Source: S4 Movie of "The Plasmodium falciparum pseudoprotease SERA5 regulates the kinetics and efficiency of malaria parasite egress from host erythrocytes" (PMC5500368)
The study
The authors delete the gene for SERA5, an abundant protein of the parasitophorous vacuole (the compartment in which the parasite grows), in blood-stage Plasmodium falciparum, and ask whether it has a role in egress, the release of daughter merozoites from the host red blood cell.

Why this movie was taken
It films 2F8_ΔSERA5, a cloned line lacking SERA5, kept in culture for about 12 weeks during cloning and expansion. Mature schizonts (the late stage containing the merozoites) were held for 4 h in compound 2 (1 μM), a reversible PKG inhibitor that stalls them just before egress, then washed into medium without it. Single panel, transmitted-light DIC, no fluorescent marker, 37°C. Imaging began 4.5 min after the first wash; the printed clock counts from the start of imaging, 0 to 25 min, with frames 5 s apart. Scale bar 10 µm. Other movies show a second SERA5-lacking clone and the rapamycin-treated parental line.

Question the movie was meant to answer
After the inhibitor is removed, what do schizonts of this line do, when, and what happens to their merozoites?

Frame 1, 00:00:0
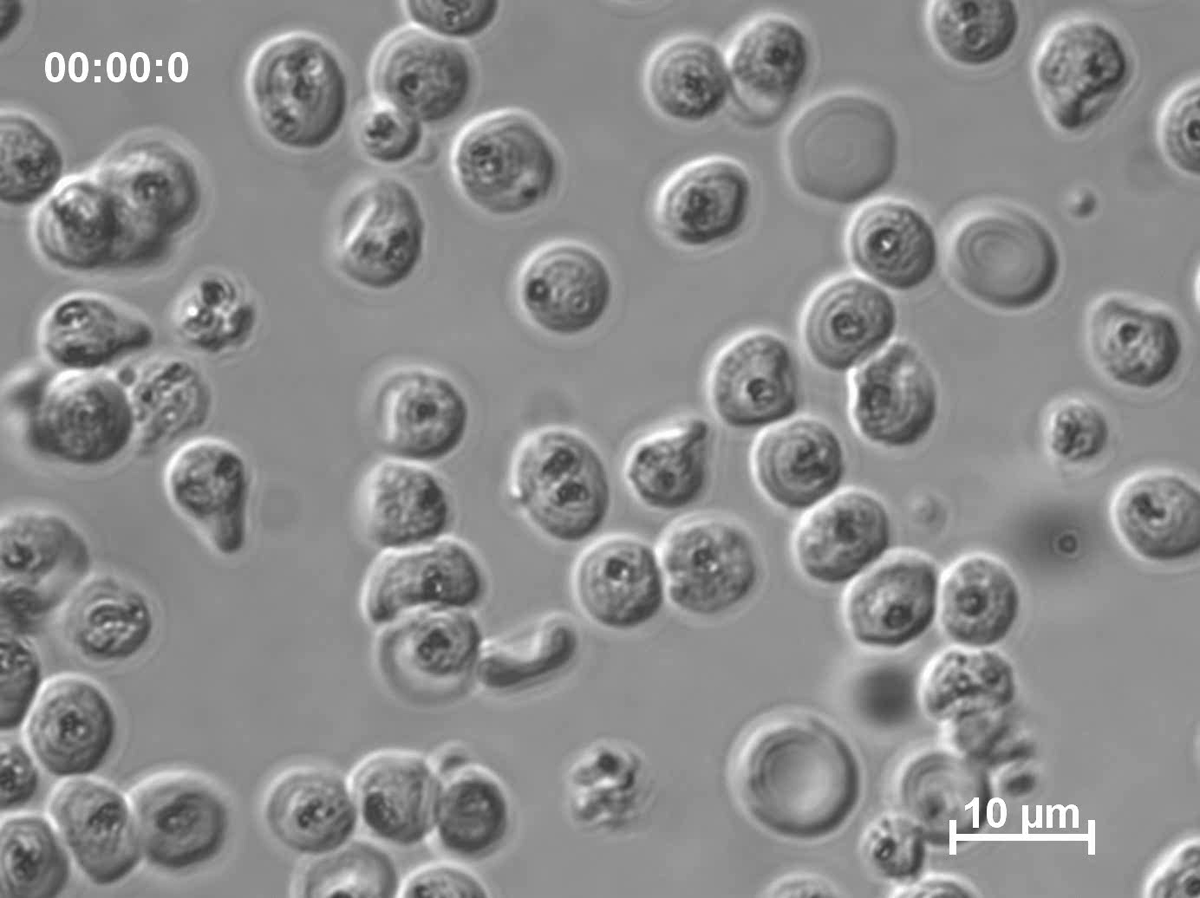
Each infected red cell here holds a schizont, a set of daughter merozoites packed inside two nested membranes, the parasitophorous vacuole membrane (PVM) and the host red cell membrane, around a residual body with the waste crystal haemozoin. In other work, rising cGMP activates PKG, which triggers discharge of the protease SUB1 into the vacuole. SUB1 cleaves SERA5, SERA6 and merozoite surface proteins; the PVM breaks first, and minutes later the red cell membrane ruptures and the merozoites disperse. This line lacks SERA5, so washing out compound 2 tests whether that sequence still runs, on what schedule, and whether the merozoites separate cleanly.

At clock zero, 4.5 min after the first wash, most schizonts remain intact: their red cells keep smooth, continuous outlines, and dark haemozoin sits clumped among granular contents. Some host cells are drawn into teardrops or show a parasite-free crescent of cytoplasm, so the parasite does not always fill its cell. A few smooth, pigment-free discs are uninfected red cells. Several knobbly clusters lack a clear host outline; they may be merozoites that egressed before filming or degenerating parasites, and one frame cannot decide. PKG is probably regaining activity, but nothing visible yet reports it.

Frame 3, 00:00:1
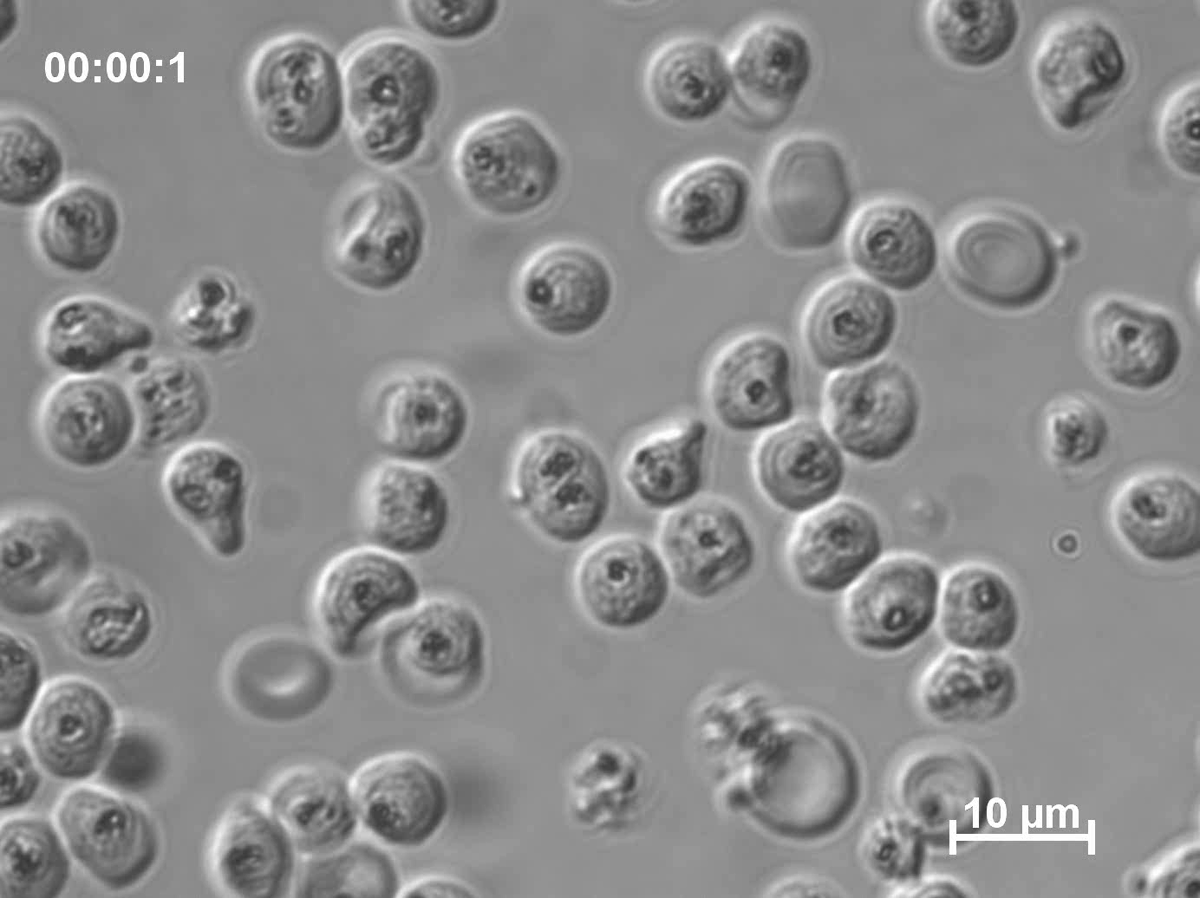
The schizonts remain stalled at the step before egress. This interval is only about 10 s, as the printed clock drops the final digit and so counts in tens of seconds. No host cell ruptures and no merozoites scatter. Schizonts that stay in place keep their outlines, granular contents and clumped haemozoin, so this frame does not show the vacuole membrane breaking. PKG may already be recovering, but SUB1 discharge and its downstream cleavages would not necessarily show in DIC.

Cells did move, though passively: they were probably still settling after the wash, rolling and sliding past one another. One schizont near the centre-left bends into a comma against its neighbour, which suggests its host membrane is still flexible, and it does not burst.

A knobbly cluster with no clear host outline drifts against a large uninfected red cell and stays largely together. Its parts therefore adhere to some extent, but they could be merozoites from an earlier egress or a degenerating parasite.

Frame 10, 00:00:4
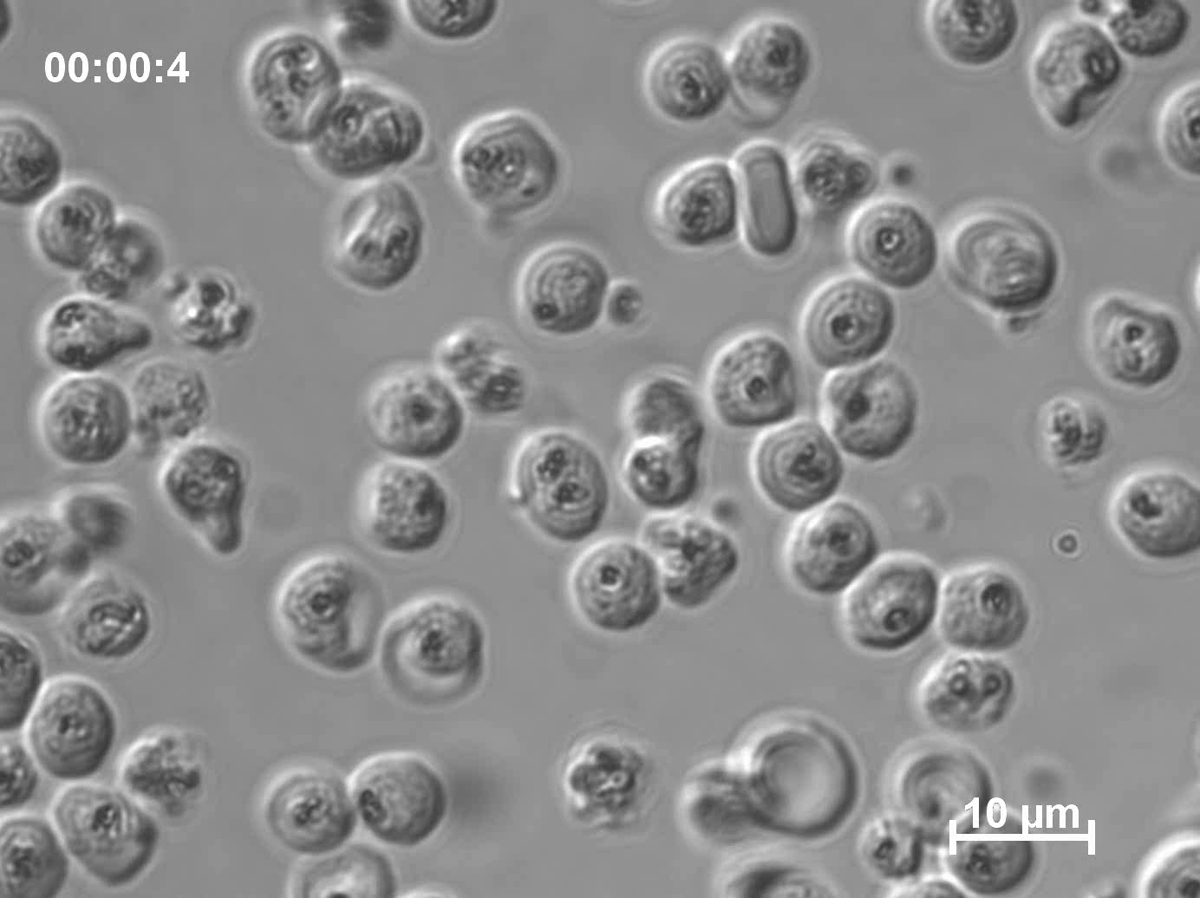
Most schizonts are still held before rupture about 45 s into filming, with continuous host outlines and clumped haemozoin. One may be an exception. A rounded schizont in the central group becomes irregular and lobed within about 5 s, with a deep cleft beside its neighbour, and keeps that shape for the rest of the interval. It could be losing host membrane support, but a rolled or crumpled cell would look similar. No merozoites scatter from it, so I would not call it egress yet.

Several knobbly clusters drift in and lodge among the schizonts, so their appearance is not egress in this field. The cluster that lay on the large uninfected cell drifted off largely whole within about 10 s and left that part of the field; the blurred object now at this cell's edge is a different arrival. Such clusters therefore hold together better than they cling to red cells, though their identity stays open. The comma-shaped schizont now looks rounder, with parasite-free cytoplasm on one side; its host membrane probably sprang back, or it simply rolled.

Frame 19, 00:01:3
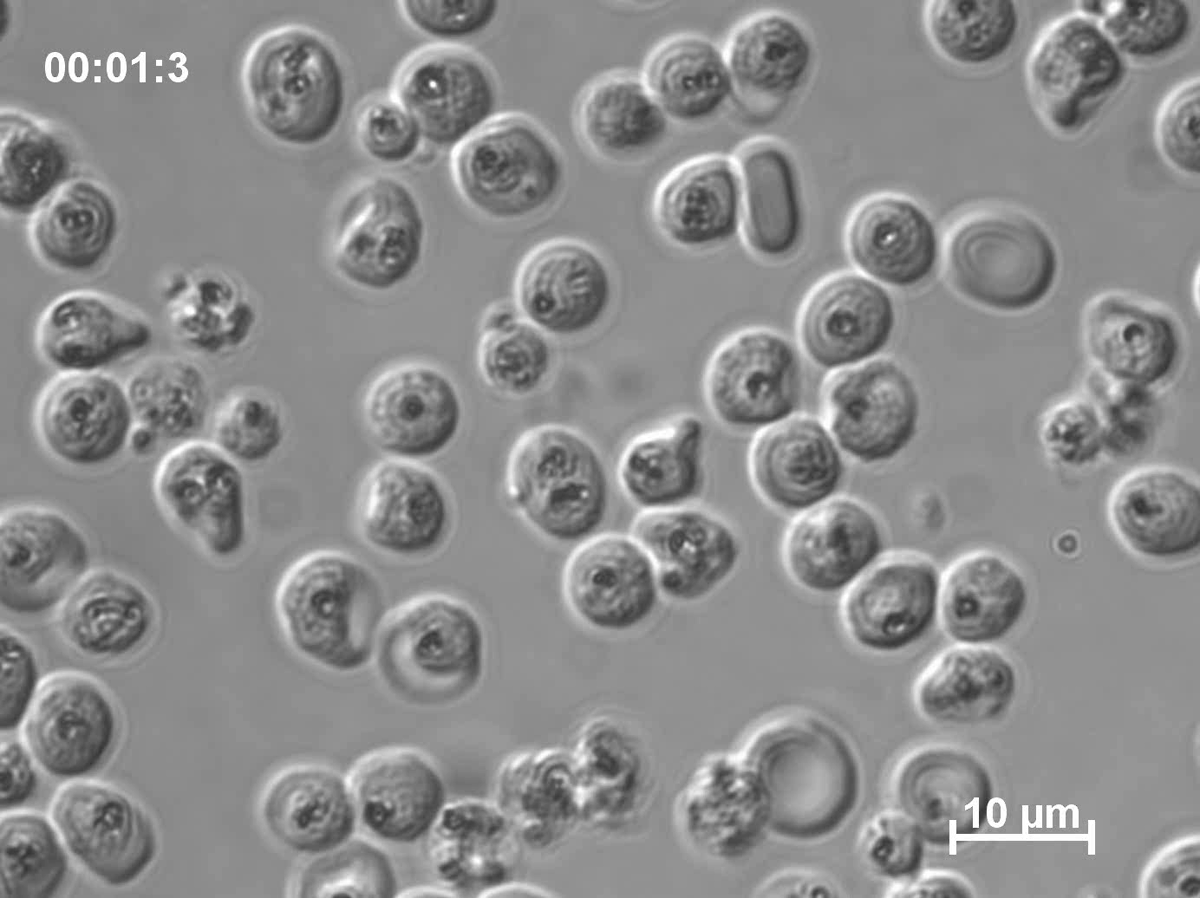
The schizonts are still held before rupture about 6 min after the wash. Those that stayed in place keep continuous host outlines and clumped haemozoin, and no merozoites scatter. If PKG is active again, its downstream proteolysis has not yet produced a break visible in DIC.

The lobed schizont in the central group, my earlier candidate for lost membrane support, is now a smoother, rounded triangle with a continuous edge and haemozoin still inside. That favours a rolled or crumpled intact cell over early egress.

Settling explains most other changes. A cell lying over the central teardrop schizont moved off and exposed its tail, and a large uninfected cell looks smooth again once material over it drifted away. Several knobbly clusters arrived already formed and came to rest side by side near the lower edge. Their parts still hold together, but because their origin lies outside the filmed events, they cannot tell us whether merozoites lacking SERA5 separate poorly.

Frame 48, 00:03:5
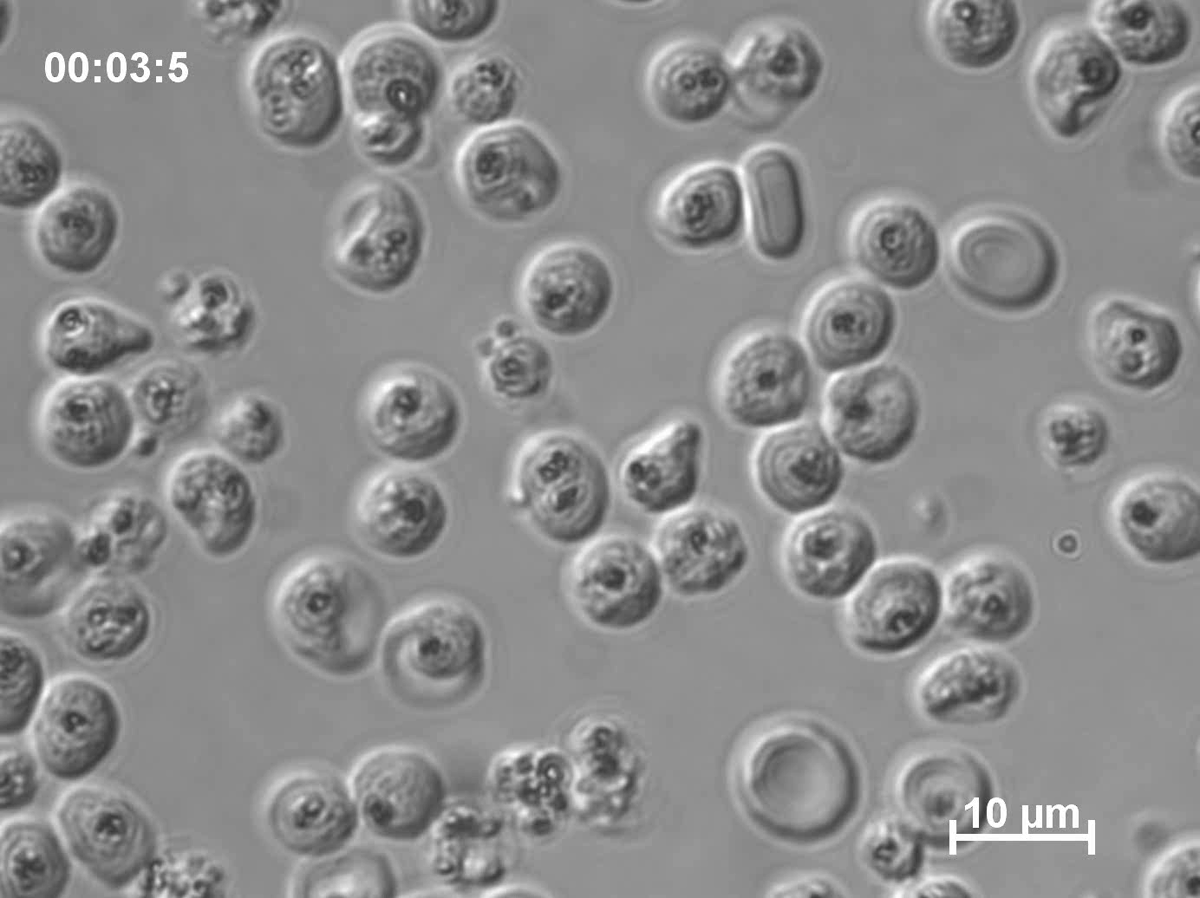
The schizonts are still held before rupture about 8 min after the wash. None that can be followed bursts or scatters merozoites. Several still show a distinct edge between parasite and a crescent of host cytoplasm, so nothing visible indicates that their vacuoles have opened. PKG may be active again, with its proteolysis still invisible in DIC.

Some cells are changing shape. The previously lobed schizont in the central group is now rounder and granular, and the comma-shaped one has broadened. A teardrop schizont at the lower left gradually shortens and widens its tail, while the central teardrop and the other left one keep theirs. In other work the vacuole rounds up minutes before egress (PMC7610674), so the gradual change in the lower left cell could be an early step, but rolling could explain the first two.

An oval schizont in the centre holds two separate haemozoin clumps, probably two parasites in one red cell.

The cluster resting against the large uninfected cell drifts away largely whole, while another arrives preformed at the left. A small granular body keeps two merozoite-sized beads attached throughout; they could be merozoites or membrane blebs. No egress has yet been filmed that would test merozoite separation.

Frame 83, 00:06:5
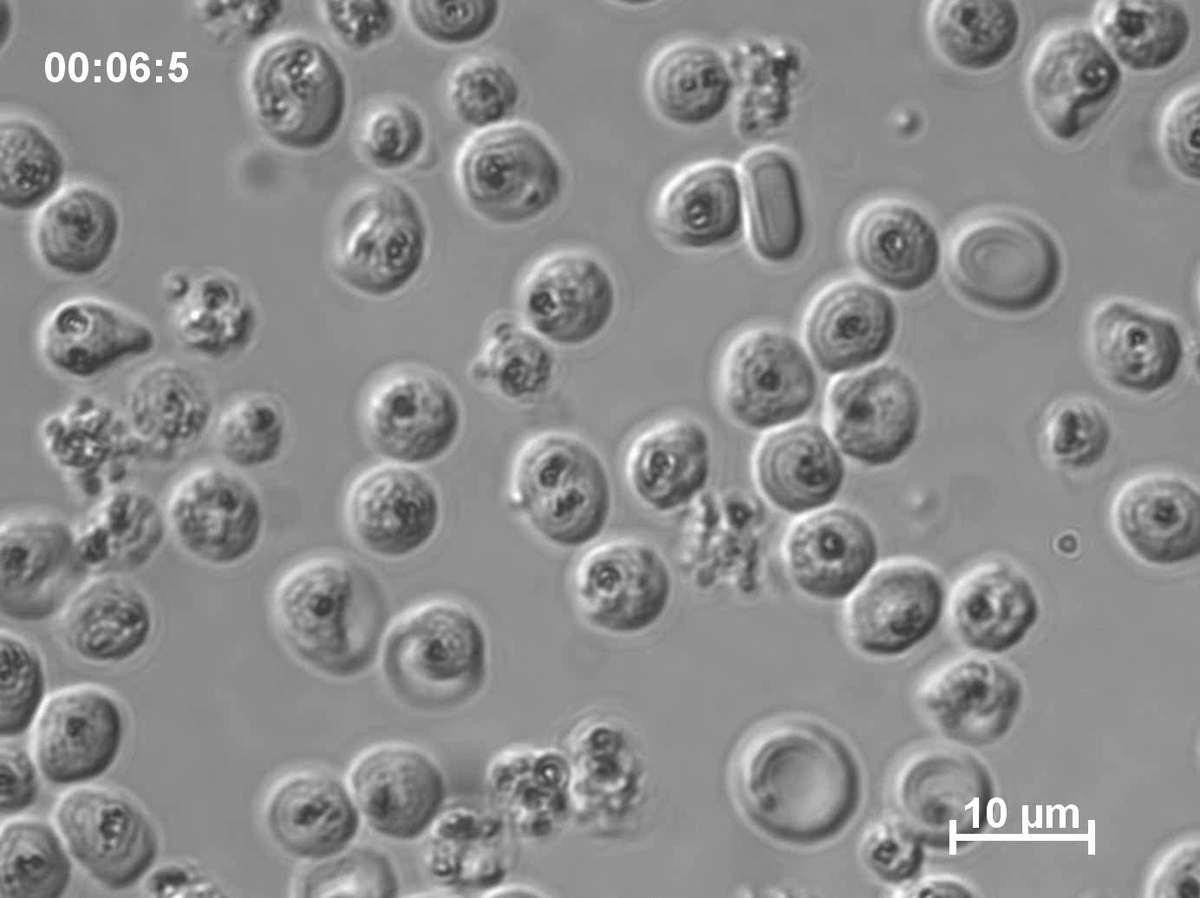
Egress has begun: without SERA5, this line can still rupture its host cells, and four schizonts burst between about 8.5 and 11.5 min after the wash. The first is the formerly lobed schizont of the central group, whose outline is complete at one moment and gone 5 s later. A large granular schizont near the upper edge follows about 9.5 min after the wash, then one at the top and one below the left teardrop cell near 11 min. In the top cell the host cytoplasmic crescent fills with granular contents during roughly the last half minute, consistent with its vacuole opening first. Most others stay intact, so timing varies between cells, probably with schizont maturity and recovery of PKG signalling.

The first merozoites do not scatter: more than 2.5 min later they remain a loose, shifting clump around haemozoin, and those of the second cell move to the upper edge as one group. Adhesion between merozoites or retention by membrane remnants could hold them. The resemblance makes earlier egress more plausible for some preformed clusters.

The central teardrop schizont draws in its tail late in the interval. The lower left teardrop had already become round by about 9.5 min, with two haemozoin bodies that now shift inside it. Both are probably progressing towards egress; a mobile interior fits an opened vacuole, which DIC does not show directly.

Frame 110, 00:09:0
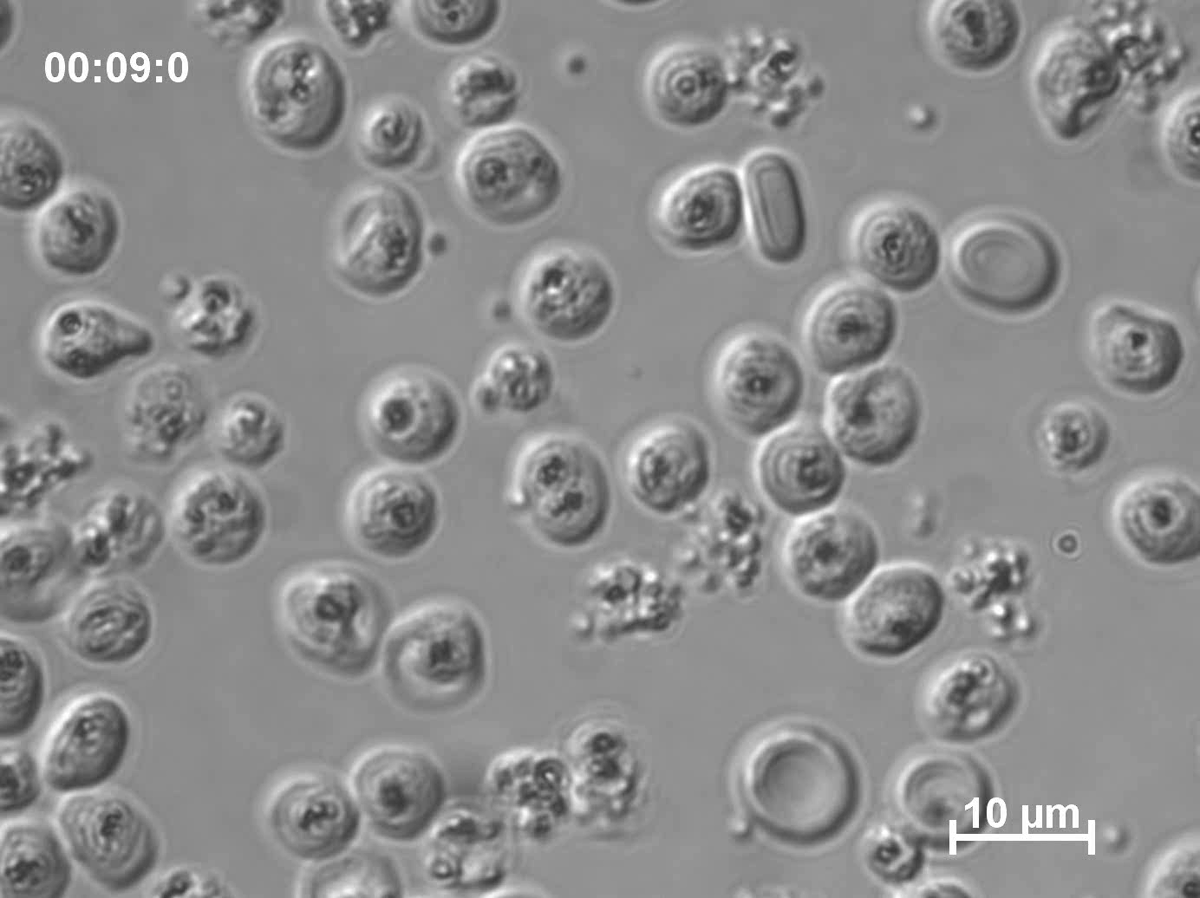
Egress is now spreading through the population: three more schizonts rupture about 11.5 to 13 min after the wash, making seven in this field. A round granular cell next to the first clump bursts first, within 5 s. The schizont at the right end of the central chain follows about 20 s later, then one at the upper right about 70 s after that. Each host outline is lost within 5 to 10 s, so rupture itself is quick; the variable part is the wait beforehand. The central teardrop schizont, which was drawing in its tail, finishes rounding but stays intact, so rounding need not lead to immediate rupture.

The released merozoites again stay close together. The earliest group is still clumped around its haemozoin after 5 min; the top group has loosened, and the right-hand group has shed a small subgroup. Dispersal is therefore incomplete, though some separation occurs.

Below the right-hand rupture, a crumpled schizont becomes rounder and its granular contents more distinct while its outline persists. Its vacuole membrane may have opened, but DIC cannot prove it.

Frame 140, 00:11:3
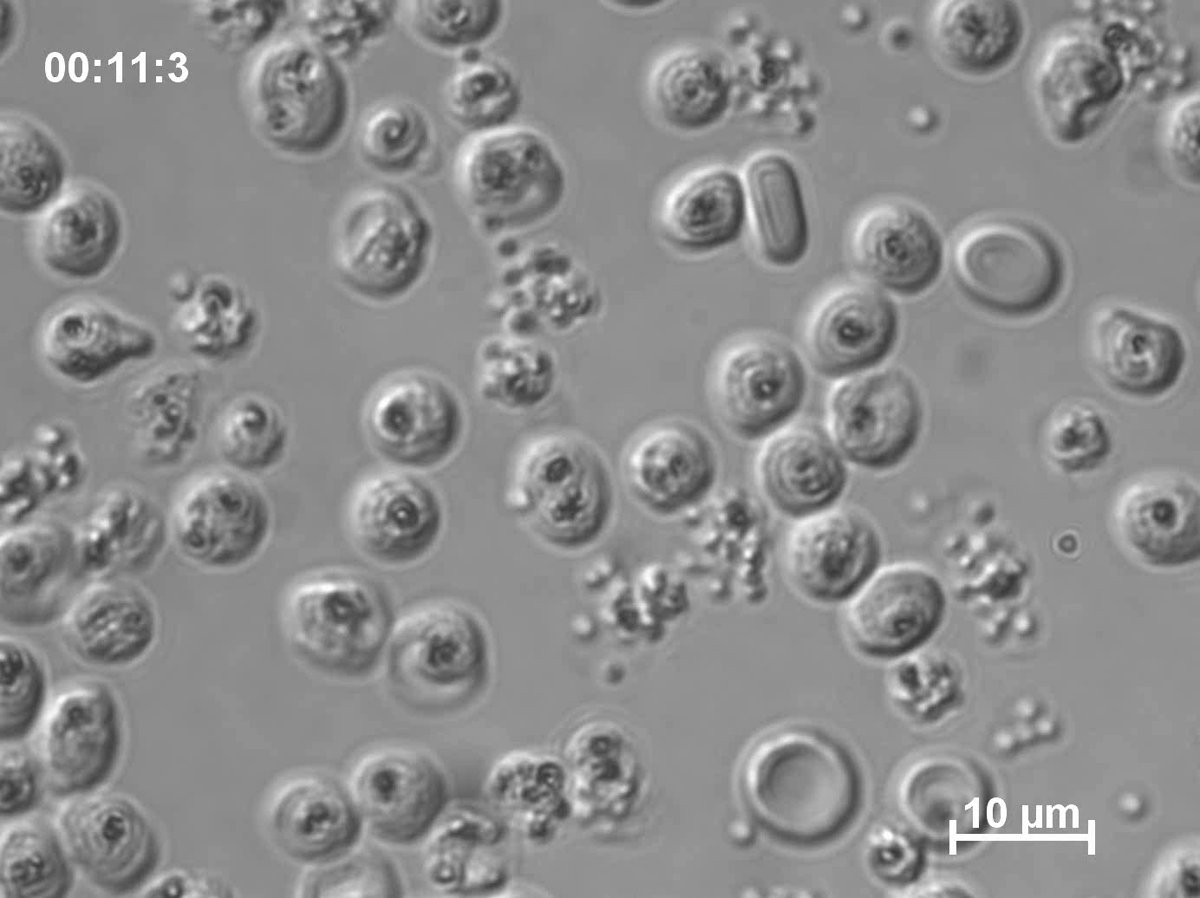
Without SERA5, egress keeps spreading cell by cell: two more schizonts rupture about 15 to 16 min after the wash, making at least nine. The first, below the right end of the central chain, is the crumpled cell that rounded up earlier. Its outline then held for more than 2 min and vanished within 5 s, so here rounding preceded rupture by minutes. The second, left of the chain, had shifting, distinct contents for minutes before it too burst within 5 s; its vacuole membrane had probably already opened. In a large crescent-bearing schizont at the lower left, granular contents spread into the clear host cytoplasm while the outline persists, which also suggests a vacuole opening. The merozoite group at the upper edge, released earlier, now loosens.

Merozoite separation remains partial. The first of these cells leaves a clump against its neighbour and a small group about a cell diameter away. The earliest-released merozoites loosen and shed a few singles, yet most stay together after some 7 min, consistent with lingering adhesion or membrane remnants. The next-to-last schizont in the chain now shows separate merozoites inside an intact outline, and may be next. Many others remain unruptured.

